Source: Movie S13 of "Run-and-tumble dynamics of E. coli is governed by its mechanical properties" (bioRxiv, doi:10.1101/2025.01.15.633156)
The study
The authors build a detailed computer model of an E. coli cell with several helical flagella in fluid, vary its body and flagellar properties, and compare its swimming and reorientation with experiments on real bacteria.

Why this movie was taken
It is an experimental recording, apparently one of those placed beside the simulations. One bacterium swims freely in dilute suspension in motility buffer. The body expresses GFP (green); the flagella are labelled with Alexa 647 dye (red); where the two overlap looks yellow. The strain is probably AD62, which swims like wild type, but this is not stated for this file. An epifluorescence microscope (63x water objective) follows the cell by moving the stage to keep it in view and in focus, so position in the frame is not the swimming path. Single panel, 80 frames per second, clock from 0 to 3.1625 s. No scale bar. The number of flagella is not known.

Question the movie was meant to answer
How are the body and flagella of a freely swimming bacterium arranged and oriented over time, and do these change?

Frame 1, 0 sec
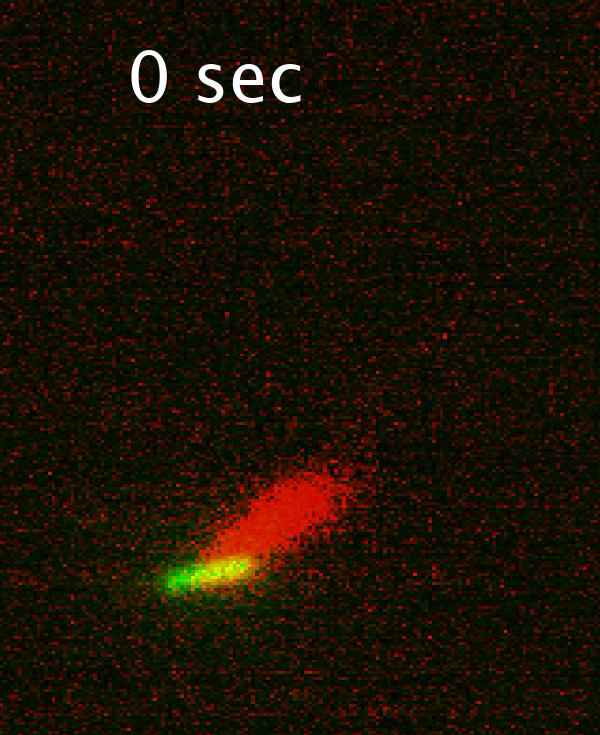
This *E. coli* cell is in a run-like arrangement, with its flagella gathered on one side into a single tail. The Alexa 647 signal forms one tapering mass, longer than the GFP-filled body. It overlaps most of the body and extends beyond one pole, while the opposite pole is bare and probably leads. A single frame of a stage-tracked cell cannot confirm the swimming direction.

From other work, each flagellum is a stiff helical filament joined by a flexible hook to a rotary motor in the cell envelope, driven by proton flow. Motors are scattered over the body. When they turn counterclockwise, the left-handed filaments wrap into a bundle that pushes the cell, while the body counter-rotates to balance torque. If one or more motors switch to clockwise, filaments can leave the bundle and the cell reorients, or tumbles.

The tail is not collinear with the body but tilted by roughly 20 degrees in projection. That would suit a bundle pulling off-axis and making the body wobble, though an early or late stage of a tumble could look similar. Individual filaments are not resolved, probably because they rotate during the exposure, so the tail's width does not reveal their number. The recording tests whether this body–bundle angle persists, oscillates or reorganises.

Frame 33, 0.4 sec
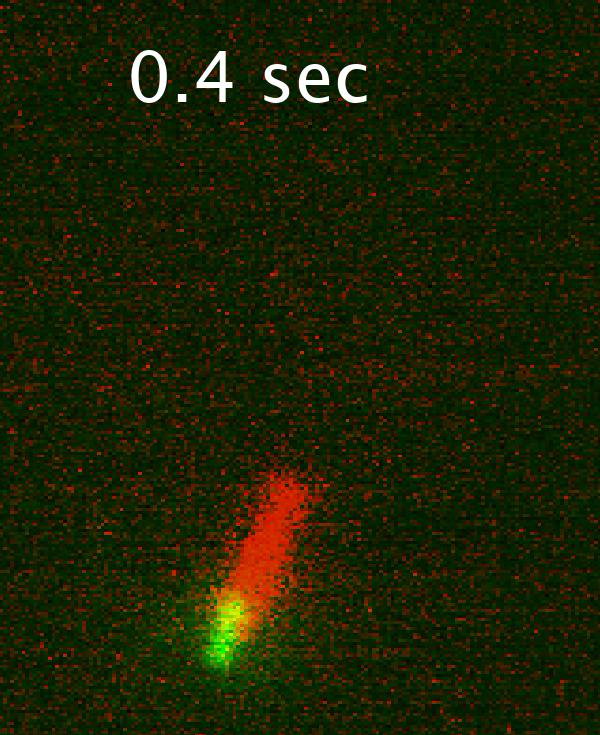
The cell has tumbled and gathered its flagella back into one bundle on a new heading. By 0.0625 s the Alexa 647-labelled filaments had split into two groups diverging from the body, so the broad, tilted tail at 0 s was more likely a bundle starting to loosen than a steady run.

The body then swung while its GFP outline looked short, probably because it pitched out of the focal plane. At 0.2 s a short tuft still stood off beside the main tail; by 0.2625 s it had merged. The body ends about 60 degrees from its starting orientation in projection, the tail only about 30, leaving them nearly aligned.

The likely cause is that one or more motors switched to clockwise and back, though rotation is not visible. The tuft may be a filament in a shorter, clockwise-induced helical form, or simply one seen end-on. After rebundling, the body still rocks against the tail, consistent with wobble.

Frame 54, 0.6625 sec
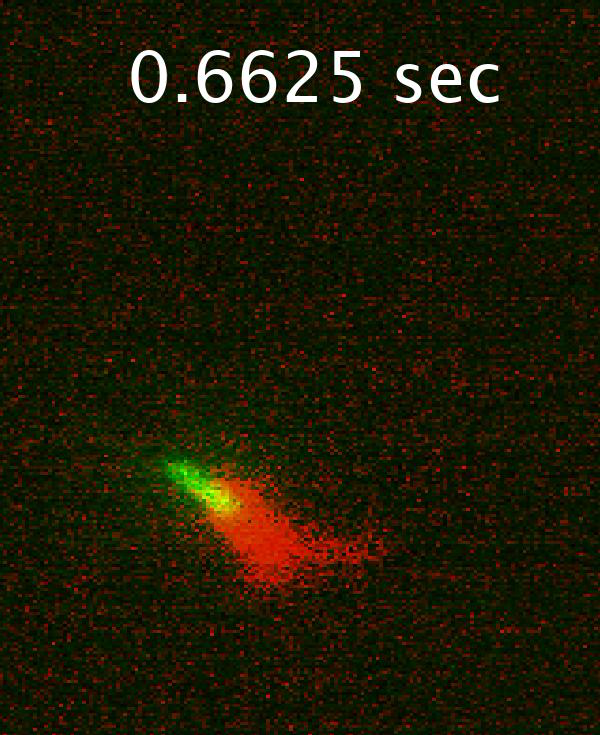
The cell has tumbled again and is now regathering its flagella, this time with a much larger turn. Until 0.5125 s it kept one bundle while the body rocked across the tail axis, leaning furthest the same way about every 37 ms, a plausible pace for body counter-rotation. By 0.525 s the Alexa 647 tail had begun to open and the body had folded sharply against it. At 0.575 s filaments splayed from both ends of the body in at least three directions, so the cell has at least three flagella.

By 0.6625 s most filaments trail behind one pole again, in a broad tail nearly in line with the body, on a heading about 110 degrees from the old one in projection. The body seems to have come round the long way: from 0.525 s its axis swept steadily in one sense through about 200 degrees, so the pole that was bare at 0.5375 s is probably the one that now carries the tail. One thin strand still diverges: probably a filament whose motor is still clockwise, or has switched back but not yet been wrapped in.

The bundled interval lasted only about 0.25 s. Brief runs are expected if motors switch at random. The wide splay suggests several filaments left the bundle, though motor switching itself is not visible. The abrupt fold at 0.525 s leaves it uncertain whether the pole leading now is the one that led before.

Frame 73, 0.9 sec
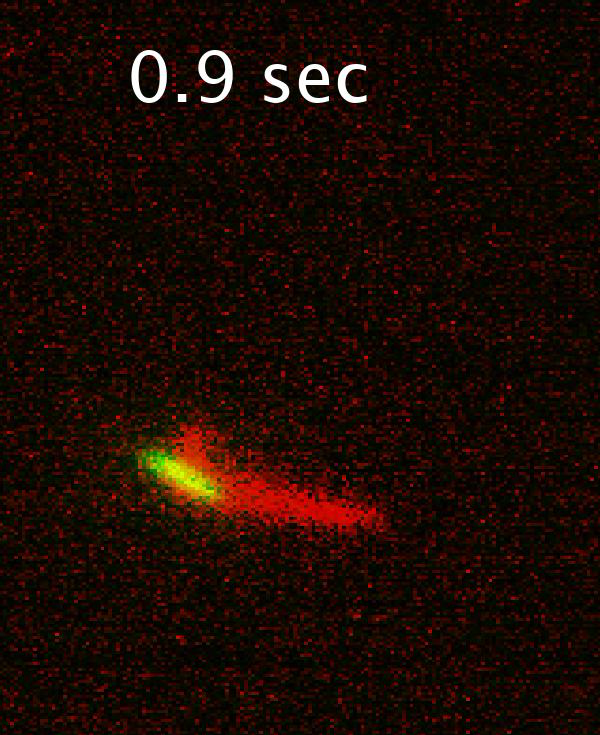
The cell has drawn most of its flagella into one slender bundle, but at least one filament seems to remain outside it. The regathering I described at 0.6625 s was incomplete: by 0.7 s the filaments had splayed into about three groups and the body lay almost across them. They closed to two groups by 0.7375 s and one tail by 0.775 s, when the body looked short, probably pitched out of focus. The tail then loosened again, with separate strands at 0.8625 s, before narrowing.

This stop-and-start bundling suggests that motors switch or filaments rejoin at different times, though hydrodynamic rearrangement or rotation of a loose bundle could also contribute.

At 0.9 s a short tuft stands off the flank near the body's free end, perhaps a filament still in a clockwise-induced form, or one foreshortened. The body keeps nearly its 0.6625 s orientation despite its large swing, while the tail has turned roughly 30 degrees and sits about 20 degrees off the body axis, so a bundle need not be aligned with the body.

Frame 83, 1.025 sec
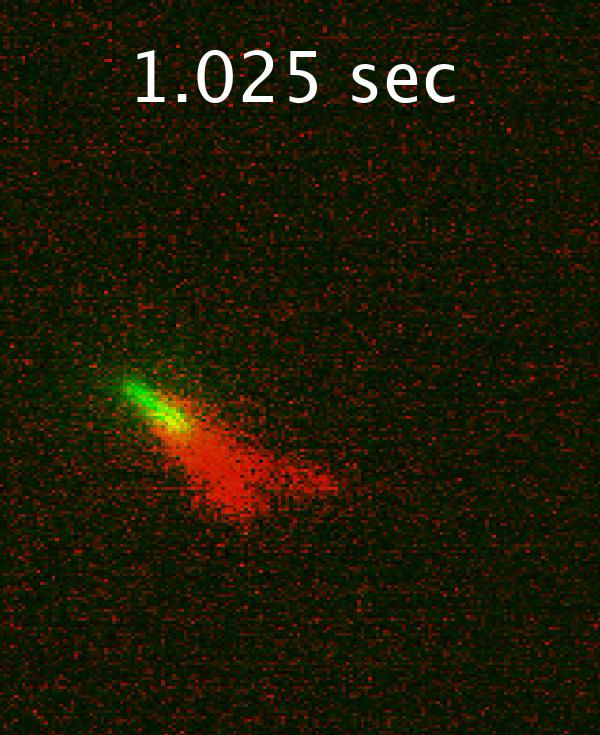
The cell is still failing to hold a tight bundle, but its stray filament is now being swept in behind the body. By 0.925 s the tail had opened into two strands, so the slender "bundle" at 0.9 s was probably strands overlapping in projection or only briefly closed. They diverged at 0.9375 s and lay together again by 0.9625 s.

Meanwhile the short tuft passed from one flank to the other between 0.9 and 0.925 s. Body counter-rotation could carry a filament's base round that fast (about 20 turns per second in other work), though these may be two filaments. At 0.9875 s a tuft pointed toward the free pole; by 1 s it stuck out sideways, and by 1.025 s it had apparently swung back into a broad, forked tail, leaving the front of the body bare.

That sweep suits a motor returning to counterclockwise with flow pulling the filament rearward, but rotation is unseen. The body rocked by about 20 degrees yet ended less than 10 degrees from its 0.9 s orientation, so a loose bundle need not cause a large turn.

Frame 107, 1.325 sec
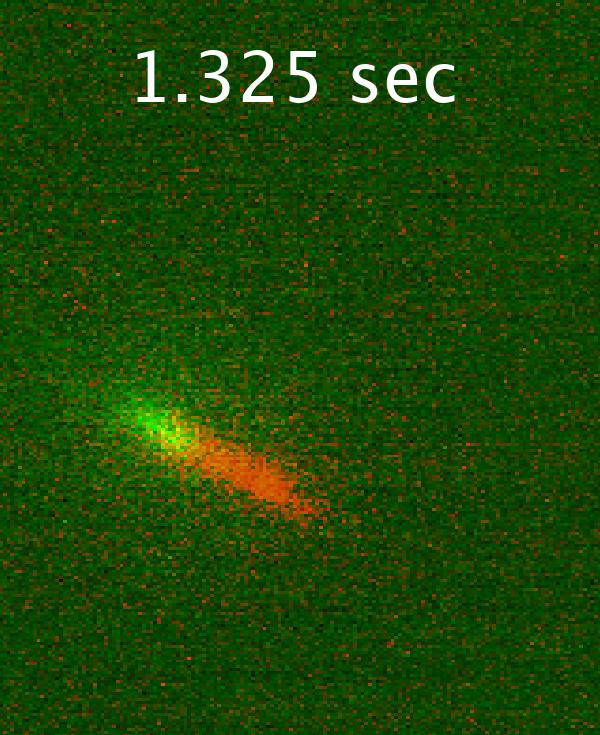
The cell has finally closed its flagella into one slender bundle, trailing within about 10 degrees of the body axis, and it kept nearly the same projected orientation while doing so. The forked tail merged by 1.075 s, a shorter strand stood apart at 1.175 s, and the filaments were together again by 1.225 s before narrowing. The returning strand suggests that one filament was slow to be wrapped in or briefly left again, perhaps through a motor switch.

At 1.125 s the body lay about 50 degrees across the tail and looked short, then was realigned by 1.175 s, while the tail barely turned. Flexible hooks probably let the body tip and roll against the bundle. Pitching out of the focal plane would exaggerate that angle, so this looks more like a large wobble than a completed tumble.

The front of the body is now blurred, probably tilted out of focus; the raised background is likely display scaling, not GFP leakage.

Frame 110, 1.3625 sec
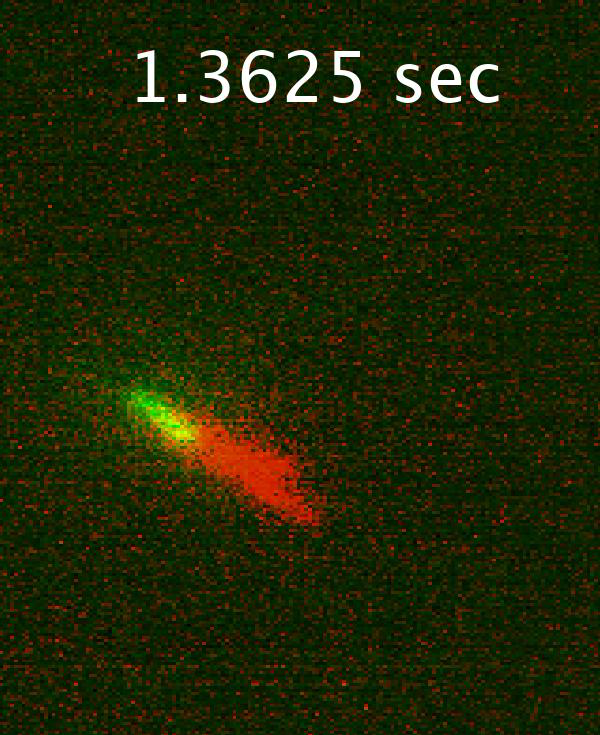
The cell keeps its flagella gathered behind the same pole while the body rocks against them, which looks more like wobble during a run than a tumble. At 1.3375 s the body leans about 10 degrees to one side of the tail axis; by 1.3625 s it has crossed to about 5 degrees on the other, the side it leaned to at 1.325 s, while the tail's heading hardly changes. That is one full rock in 37.5 ms, the spacing already seen between 0.4125 and 0.4875 s. It would suit a body counter-rotating at a few tens of turns per second, with flexible hooks allowing the tilt, though one cycle here establishes little alone.

The bundle has also become less compact: its far end is now broader and notched, with a shorter tip beside a longer one. One filament may be starting to separate, or filaments rooted at different points may simply end at different distances; brighter display exaggerates the width. The body is sharp again, so it probably tilted back into focus, and the fallen background supports display scaling.

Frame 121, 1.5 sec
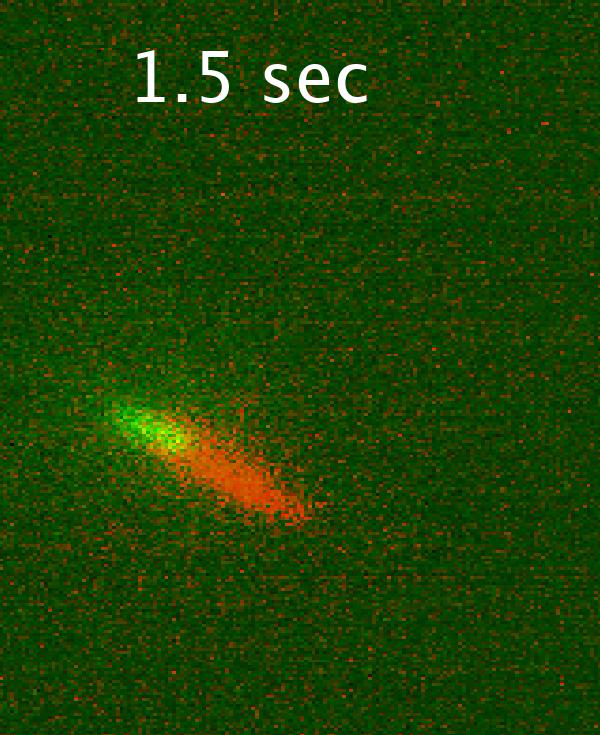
The cell is holding a run: its flagella stay gathered behind the same pole, and the tail's projected heading changes by only a few degrees, while the body wobbles about it. The body tilts roughly 5 degrees to one side of the tail axis at 1.425 s, over 10 degrees to the other at 1.475 s, and is back within 10 degrees by 1.5 s. It leans furthest the same way at 1.3625, 1.4, 1.4375 and 1.475 s, a regular 37.5 ms beat, or about 27 per second. This strengthens the wobble reading: off-axis thrust through flexible hooks probably tips the counter-rotating body, and other work finds wobble of about 20 degrees in buffer (PMC4938119). At 80 frames per second, a rock near 53 per second could look the same.

The notched tail end at 1.3625 s did not develop into a split. It was gone by 1.3875 s, reappeared at 1.475 s and had narrowed again by 1.5 s, so my suggestion of a departing filament looks less likely. The bundle is probably showing different sides as it turns, with filament tips ending at different distances. Together since about 1.225 s, this bundle has just outlasted the earlier interval of about 0.25 s, suggesting that most motors are turning counterclockwise.

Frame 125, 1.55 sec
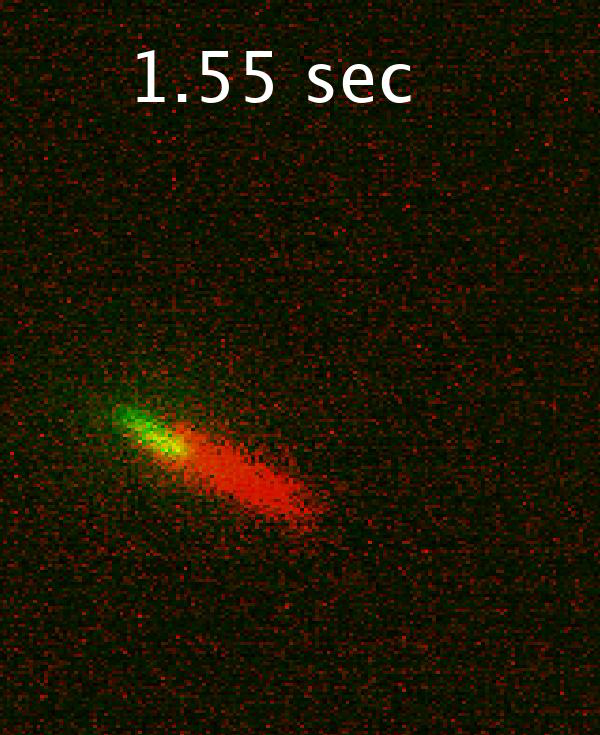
The cell is still running on one bundle trailing from the same pole, with the tail's heading steady to within a few degrees. The body stays nearly collinear with it, ending only about 5 degrees off in projection. That is within the wobble already seen and is not a reorientation.

The bundle's free end again showed a short tip beside a longer one at 1.5125 s, closed into a single, slightly curved end by 1.525 s, and is now somewhat broader but not split. This brief reappearance further supports filaments of uneven reach seen from changing sides, rather than one leaving after a motor switch. Bundles typically turn at about 100 turns per second or faster in other work, too fast for 80 frames per second to follow, so the spacing of these notches cannot give a rotation rate. A filament briefly loosening and being drawn back remains possible.

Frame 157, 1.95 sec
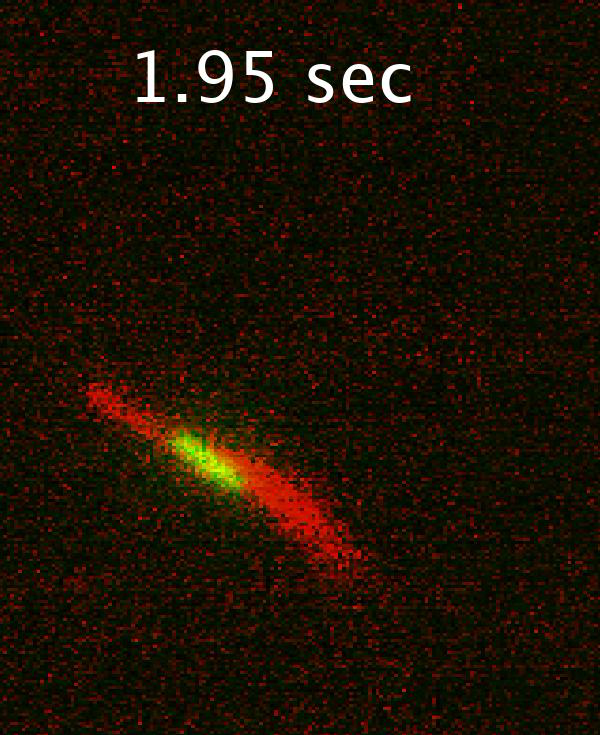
The cell has ended its run and is tumbling: at least one filament has left the bundle and now projects from the opposite pole. The bundle, gathered since about 1.225 s, had swollen by 1.6125 s, so its broadening at 1.55 s may have been the first loosening. By 1.6875 s Alexa 647 signal covered the body and reached just past the formerly bare pole. At 1.75 s a thin strand splayed to one side opposite a forked main tail, while the body lay across them and looked short, probably pitched.

The main tail had closed by 1.8125 s, but the strand stayed out, sweeping roughly 70 degrees to lie almost opposite the bundle. One motor probably switched to clockwise while most stayed counterclockwise, though a filament not yet wrapped in is possible. Its thrust direction cannot be inferred without its handedness and rotation.

Despite the disruption, the body ends within about 10 degrees of its 1.55 s projected orientation, as in the earlier loose-bundle episode.

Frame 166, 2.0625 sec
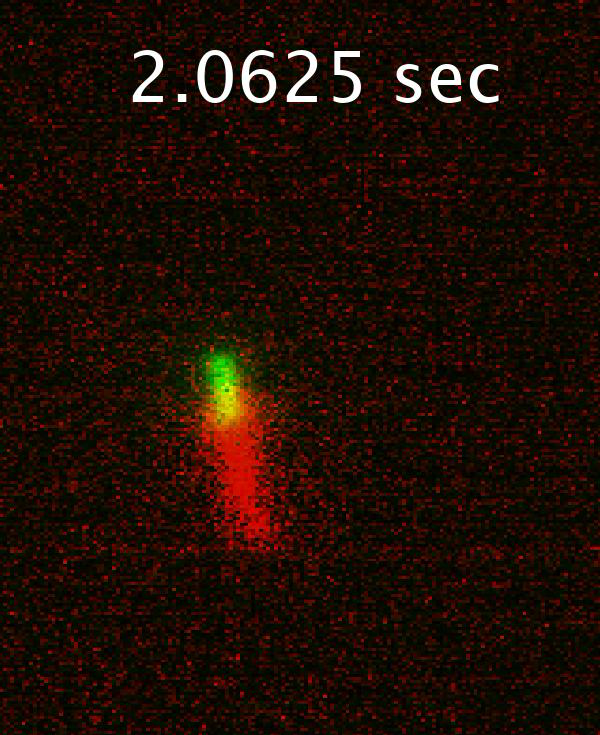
The cell has recaptured its stray filament and, in doing so, made the turn this tumble had so far lacked. The filament stayed out ahead of the body until 2 s, when its tip began to hook. By 2.025 s it had collapsed into a short, broad tuft beside the front pole, with the body still on its old heading. By 2.05 s diffuse Alexa 647 signal lay beside the bundle and the body had swung roughly 50 degrees, while the bundle's far end lagged and bent. By 2.0625 s one tail trailed from the same pole, within about 10 degrees of the body axis.

The filament's motor probably returned to counterclockwise, letting rotation and flow wrap it rearward; the tuft could reflect a change in helical form or simply foreshortening. The body turned opposite to the filament's sweep, as expected for a swimmer with no net torque, where viscous drag dominates. Here reorientation came with rebundling, rather than while the filament was held out.

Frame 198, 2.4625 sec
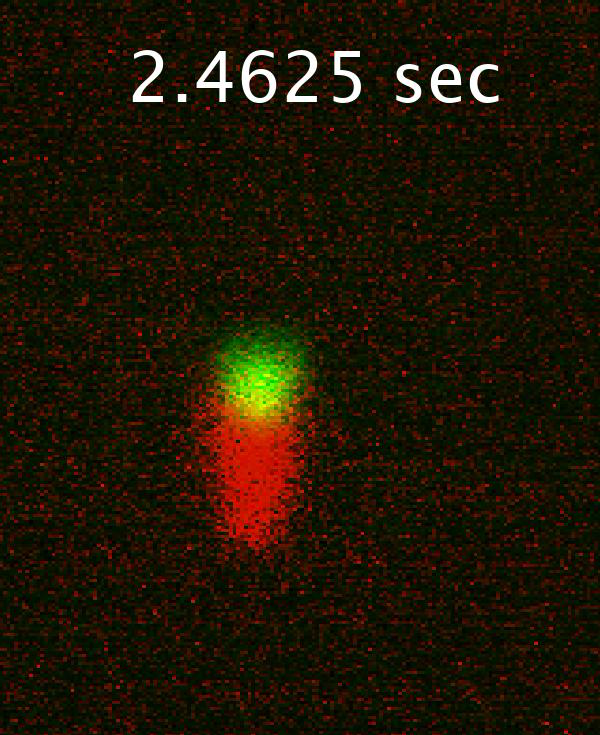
The cell has settled into a new run after recapturing its filament. One bundle trails from the same pole throughout, with no strand leaving it, so the motors probably all stay mostly counterclockwise. At 0.4 s or more, this is among the longest bundled intervals so far. The bend left in the bundle's far end by the last turn had largely straightened by 2.125 s.

The tail's heading then drifts slowly, about 15 degrees in projection overall. Rotational Brownian motion could account for that: other work on swimming *E. coli* suggests wandering of roughly 10 degrees in this time. A curved run or slow relaxation after the tumble could contribute.

The body becomes broad and diffuse, most strongly by 2.325–2.4 s, then sharpens partly. Its front blurs more than the bundle's tip, so the cell is probably tilted, swimming partly out of the focal plane. This defocus also widens the bundle, so the width is not evidence of loosening, and it would hide body wobble or a faint loose filament.

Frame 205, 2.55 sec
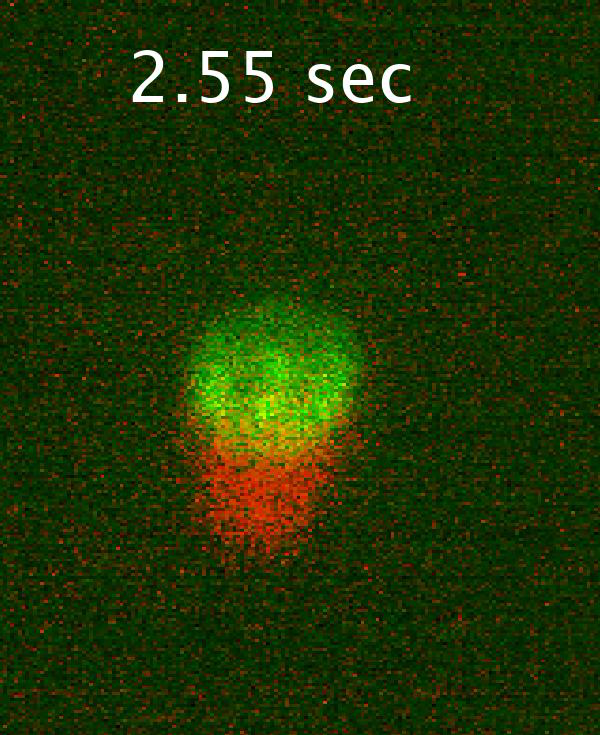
The cell appears to be continuing its run while carrying its body out of the focal plane. The flagella still trail from the same pole as one tail, whose projected heading changes by only a few degrees, and no strand is seen to separate. Most motors are therefore probably still turning counterclockwise.

From about 2.4875 s the GFP-filled body spreads steadily into a disc more than twice as wide by 2.55 s. A bacterium cannot swell that much in under 0.1 s, so this is defocus. The bundle blurs too, but less than the body, which supports the tilted posture suggested at 2.4625 s. At the typical 20–30 µm/s known from other work, a tilted cell could move 1–2 µm in depth in this time, enough to cause such blur. Focus drift or further pitching could contribute.

The bundle looks shorter partly because the blurred body covers its base. A faint loose filament or the start of a tumble could be hidden.

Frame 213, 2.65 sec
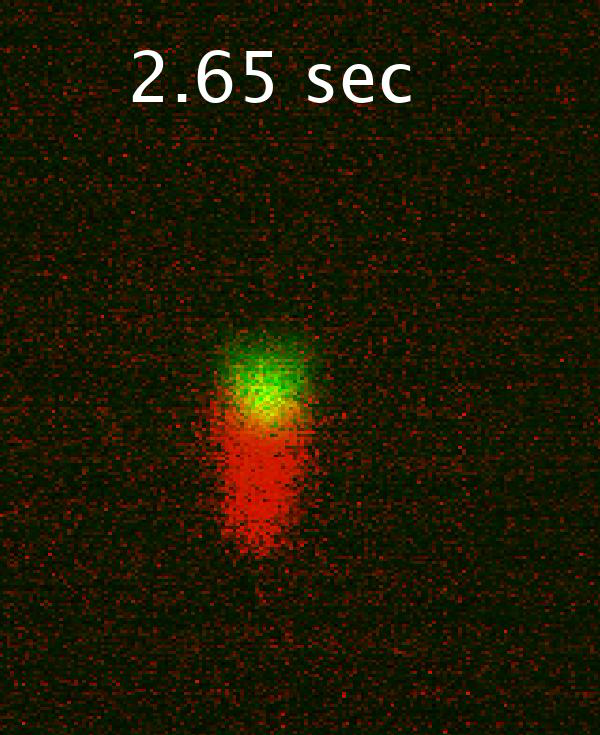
The cell has stayed in its run, with its flagella still trailing from the same pole as one tail whose projected heading has shifted by only a few degrees. The hidden tumble I allowed for at 2.55 s now looks unlikely, although a brief loosening could have been masked. Bundled since 2.0625 s, nearly 0.6 s, this is the longest such interval so far, so most motors probably remain counterclockwise.

The GFP-filled body blurs further until 2.6 s, its ringed disc being a defocus pattern rather than internal structure, then becomes compact within 50 ms. The cell probably swam out of the focal plane and the tracking stage caught up, since body and bundle sharpen together without turning.

The refocused body looks little longer than wide, with its front fainter than the pole beside the bundle. It is probably pitched steeply, front out of focus, which fits the tilted run suggested earlier. Its true angle to the bundle in depth therefore remains unknown.

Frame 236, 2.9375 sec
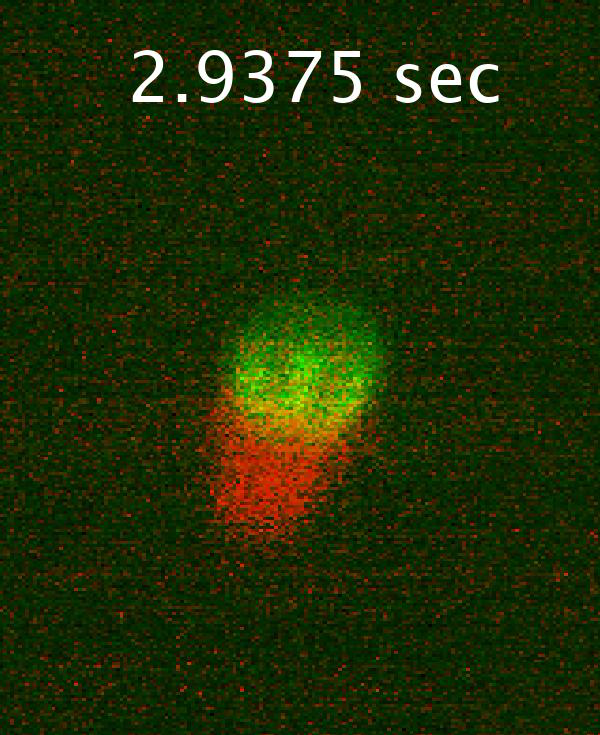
The cell kept its run going for most of this interval, but may now be starting to turn. At 2.7–2.75 s, back in focus, its flagella form a cone that is wider than the body near its base and tapers to one tip, as expected if filaments rooted around the body converge into a bundle. The body is then roughly twice as long as wide and nearly collinear with the bundle, so I overstated its pitch at 2.65 s: some of that roundness was residual defocus.

From 2.8 s the body spreads into a disc again, more than the bundle's tip does, suggesting that the cell is still swimming at a tilt out of the focal plane. Body and tail then swing together by roughly 10–15 degrees in projection, mostly after 2.8875 s. That is fast for rotational Brownian motion, though tilt could exaggerate it. Wobble or an early tumble is possible; no separate filament is visible, but defocus could hide one.

